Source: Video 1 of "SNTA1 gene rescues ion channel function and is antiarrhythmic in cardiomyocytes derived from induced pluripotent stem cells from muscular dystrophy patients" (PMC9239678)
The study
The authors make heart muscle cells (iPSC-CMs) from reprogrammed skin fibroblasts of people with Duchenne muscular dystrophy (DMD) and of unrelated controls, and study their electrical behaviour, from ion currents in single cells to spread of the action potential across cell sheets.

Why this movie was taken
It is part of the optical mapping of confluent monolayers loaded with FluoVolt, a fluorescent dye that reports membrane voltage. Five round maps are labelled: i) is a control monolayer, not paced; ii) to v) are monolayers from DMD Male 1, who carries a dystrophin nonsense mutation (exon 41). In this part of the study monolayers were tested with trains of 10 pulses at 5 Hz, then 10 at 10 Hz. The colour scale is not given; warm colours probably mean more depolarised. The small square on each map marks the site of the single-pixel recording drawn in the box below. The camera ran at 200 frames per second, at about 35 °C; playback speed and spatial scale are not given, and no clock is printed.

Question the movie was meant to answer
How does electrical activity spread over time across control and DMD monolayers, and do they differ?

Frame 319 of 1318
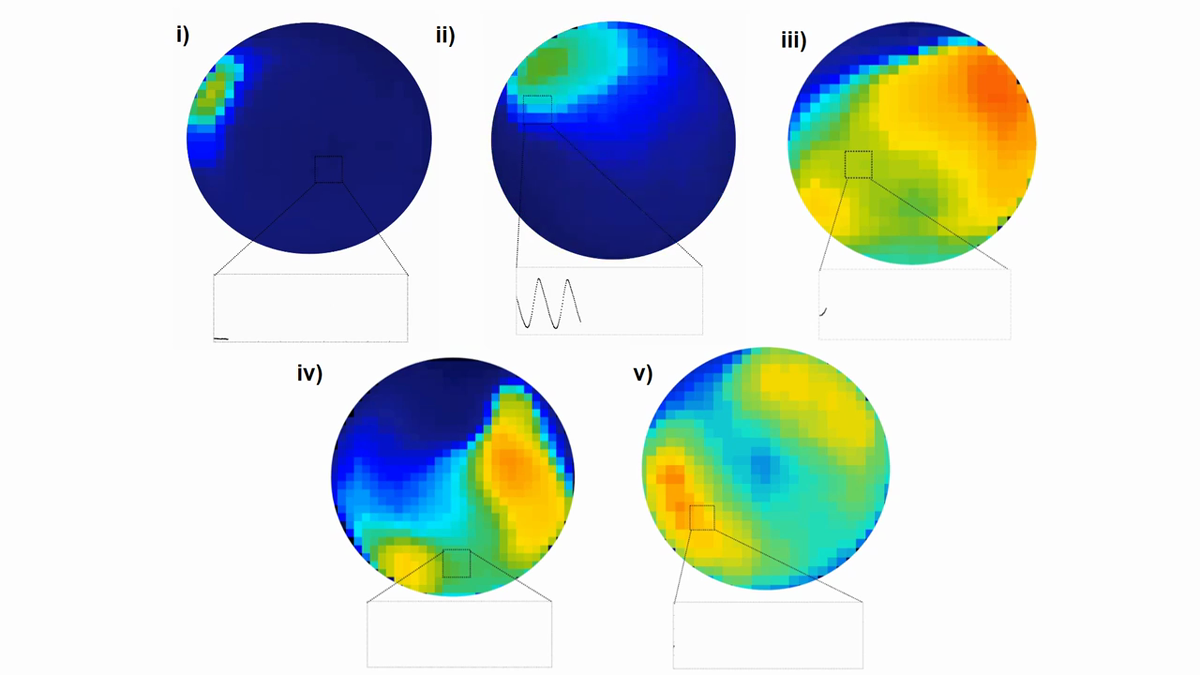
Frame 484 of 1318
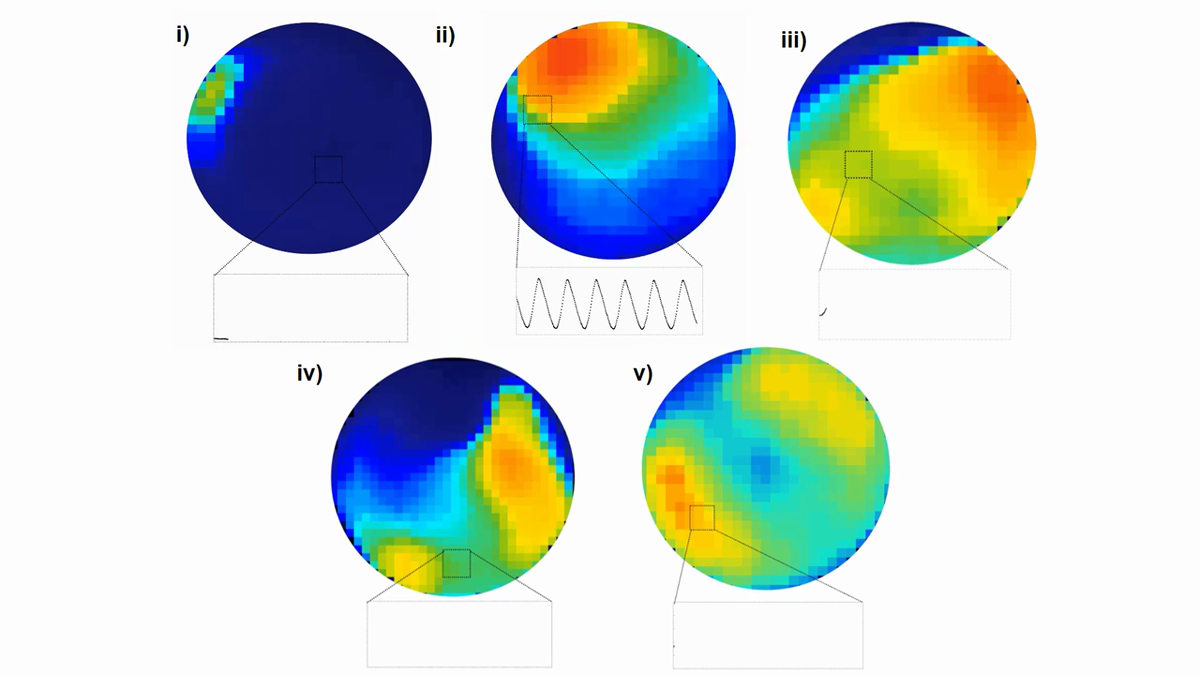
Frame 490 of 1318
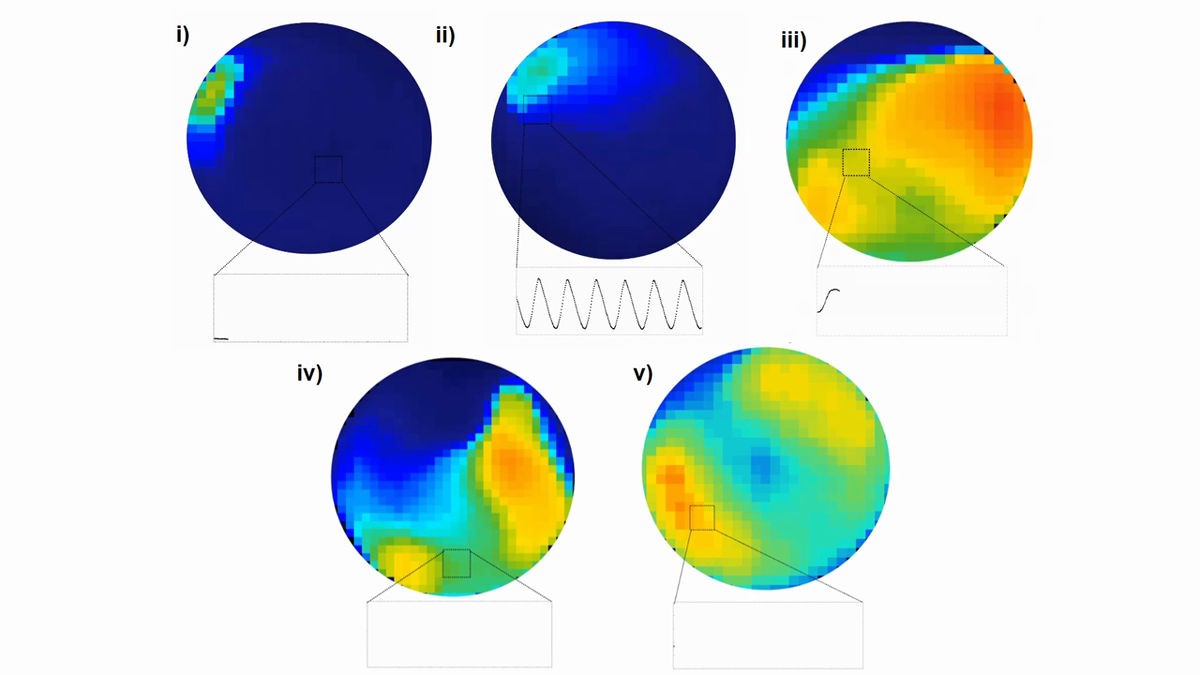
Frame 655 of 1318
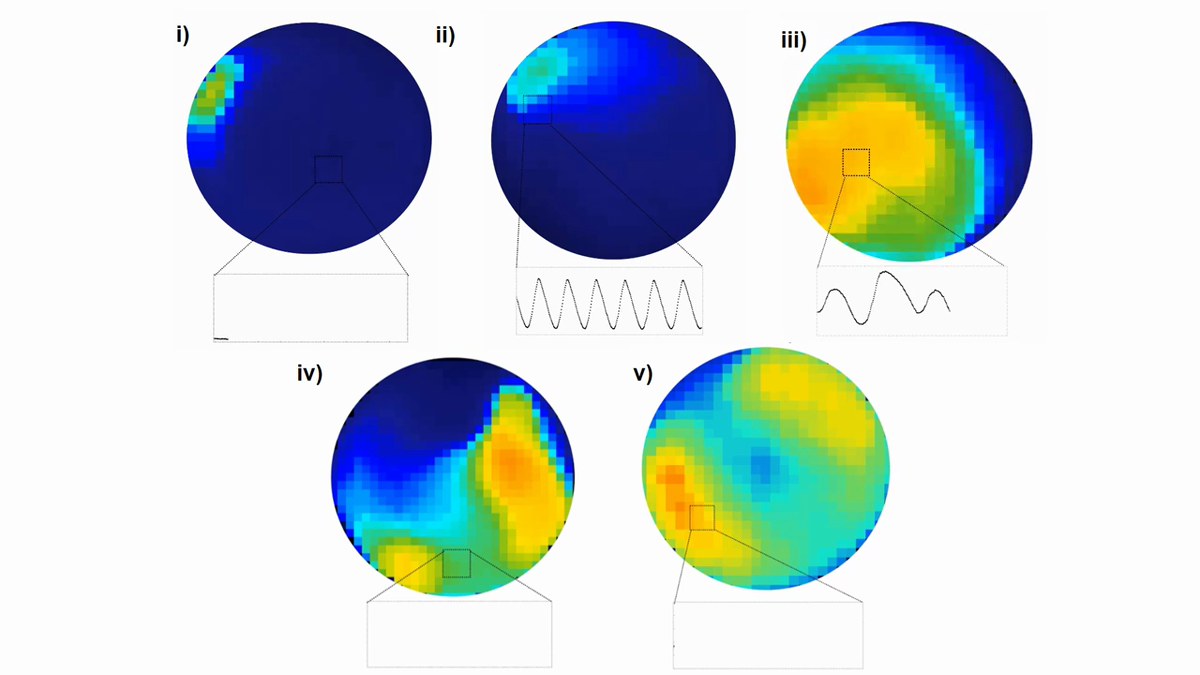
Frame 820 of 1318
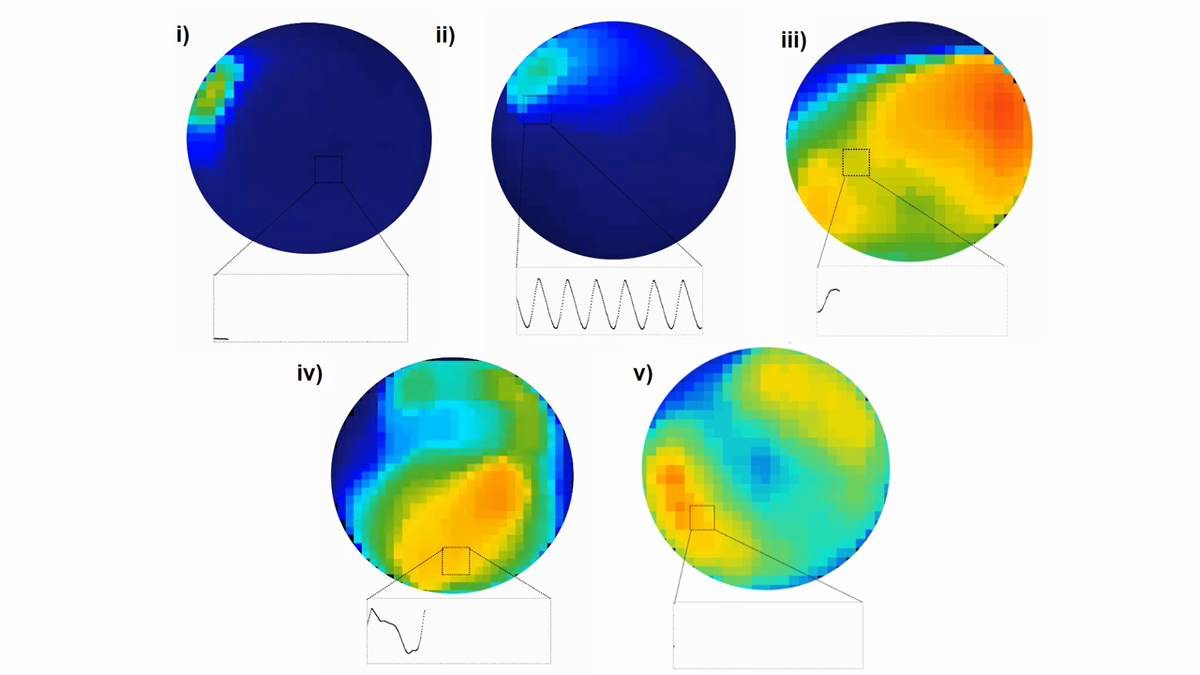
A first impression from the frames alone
Margin fires on every lap while much of the interior responds strongly only on alternate laps. Seen: states about two laps apart match (527 with 655, 565 with 678, 603 with 715). A thin marginal crescent alternates with excitation of about two thirds of the sheet, and the sampled trace alternates small and tall peaks. Inference: this may be 2:1 or graded conduction from a 1:1 marginal circuit into a slower-recovering interior, not uniform alternans of every cell. The margin would act as the driver, and small interior peaks would be passive gap-junction current. A pivot that meanders with a two-lap period could look the same. Established: incomplete recovery of sodium channels or calcium cycling can produce alternation at fast rates. Only about four laps are shown.

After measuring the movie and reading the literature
Rotating heart wave skips the centre every second lap
In one sheet of Duchenne patient heart cells, over less than four laps, a circling wave fired the top and right rim on every lap but fully excited the middle only on every second lap; the cause is untested.

What cannot be tested comes first: this is one sheet of four patient sheets, under four laps, as filtered colours. Nothing in the movie can establish the cause.

The map must be read the right way round. In the control, navy sweeps in as the trace upstrokes and warm colour returns as the action potential ends, so navy is depolarised.

The observation holds. Sheet iii matches itself after two laps (r 0.97) and poorly after one. In all 88 interior grid pixels the response is small, large, small, large, the small under half the large; at the very centre 0.05, 0.80, 0.04, 0.80 against 0.78, 0.87, 0.77, 0.88 at the right rim. The half-rate component dominates at the centre (0.35 vs 0.16) and is the weaker at the margin (0.12 vs 0.32). Sheets ii and v show no comparable half-rate component.

The rim is not a uniform driver. Its bottom is weak on every lap, and at lower left the order is reversed in all 51 pixels. This is spatially discordant alternation of one rotating wave, with near 2:1 activation of the interior. The pivot also follows a two-lap path, with one singularity of one sign in 66 of 71 frames. The first reader's rival is thus true as description; which drives which is unresolved.

Incomplete recovery is the preferred cause, at about 0.6. The interior is less repolarised before the small front in 81 of 83 pixels. But this test is biased, because response size is measured from the foot: sheet ii gives a similar answer on its few unequal beats (54 of 63). The lower peaks of small responses, 255 of 255 in iii against 15 of 63 in ii, are not explained by that bias. The paper's monolayer action potentials last about 1.1 s (Fig. 8d), near the inferred 1.2 s lap, yet its isolated Male 1 cells last only 218 ms. Sheet ii turns faster without ordered alternation, but no singularity lies in its field (0 of 76 frames), so it is a weak control.

A caution: the printed trace does not match the colour at its drawn square, and the clocks differ.

The paper plots the small-tall trace (Fig. 8e ii) and calls the sheet a single rotor; alternation is not mentioned in the passages searched. Period-2 discordant rotating waves with nodal lines are established in rat monolayers (PMC5552747), and a closer-sounding 2007 paper could not be opened. What remains new is the setting: a human dystrophin-deficient sheet.

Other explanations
(a) A two-lap meander of the pivot is the prime mover. FOR: the tip has a two-lap orbit. AGAINST: higher level before small responses, but that test is biased. Cause and effect cannot be separated. About 0.25.
(b) Uniform alternans of all cells. Against: centre small/large about 0.06, right rim about 0.88, reversed order at lower left (0 of 51). Excluded for this clip.
(c) Strong 1:1 rim driver with a passive interior (first reader). Partly against: weak bottom rim, reversed lower left; graded fall over more than half a radius with about 6-7 frames' delay. Spatial filtering blurs this, so passive spread is open.
(d) Display artefact. Against: laps not identical, no alternation in ii and v by the same pipeline, and Fig. 8e ii plots the small/tall trace. Not excluded: trace and map disagree at the drawn box. About 0.05.
(e) Two independent sources. Against: never more than one singularity, all one sign.

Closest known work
NEAREST OPENED: PMC5552747 (passages): calcium imaging of neonatal rat monolayers; free and obstacle-anchored rotating waves with period-2 discordant alternans and nodal lines mapped at f/2. Same: rotating wave, period 2, oppositely phased regions, f/2 measure. What is left as new: voltage, a human DMD sheet, and an interior near 2:1 at a slow lap; the kind of dynamics is not new.
PMC11458432 (passages): discordant calcium alternans and N:M block under pacing, and spirals after wave breakup; not lap alternation in a human rotor.
PMC4829862 (passages): discordant alternans islands lead to reentry in fibrotic rat monolayers; stable reentry removed them, unlike here.
PMC13710728 (passages): human iPSC engineered heart tissue with APD alternans just before rotors, not during one.
PMC1913880 (Kim 2007, 'Cardiac beat-to-beat alternations driven by unusual spiral waves'): tried, not in the open collection; title only, may be nearer still. PMC1177363 also not open.
PMC11666346: abstract only, alternans in hiPSC-CMs with isoproterenol.

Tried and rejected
First disc crop missed the top of the sheet, redone. First trace digitising missed the box. Fixed-window amplitude maps had a seam at 270 deg, replaced by per-pixel detection. The first tip script crashed on sheet ii because it found no tips; rerun: ii has 0 singularities in 76 of 76 frames within r<0.85R, so its core is not seen in the field and it is a weak comparison for a central rotor; v has more than one in 85 of 91 frames and iv in 44 of 90. The higher-foot test proved biased. Sheet ii also gave some unequal beat pairs (63 interior), which its median index of 0.01 hides; at least one came from a split detection (frame 457). No conduction velocity is claimed: Figs 4a and 8a give conflicting scales (4 mm, 2 cm).

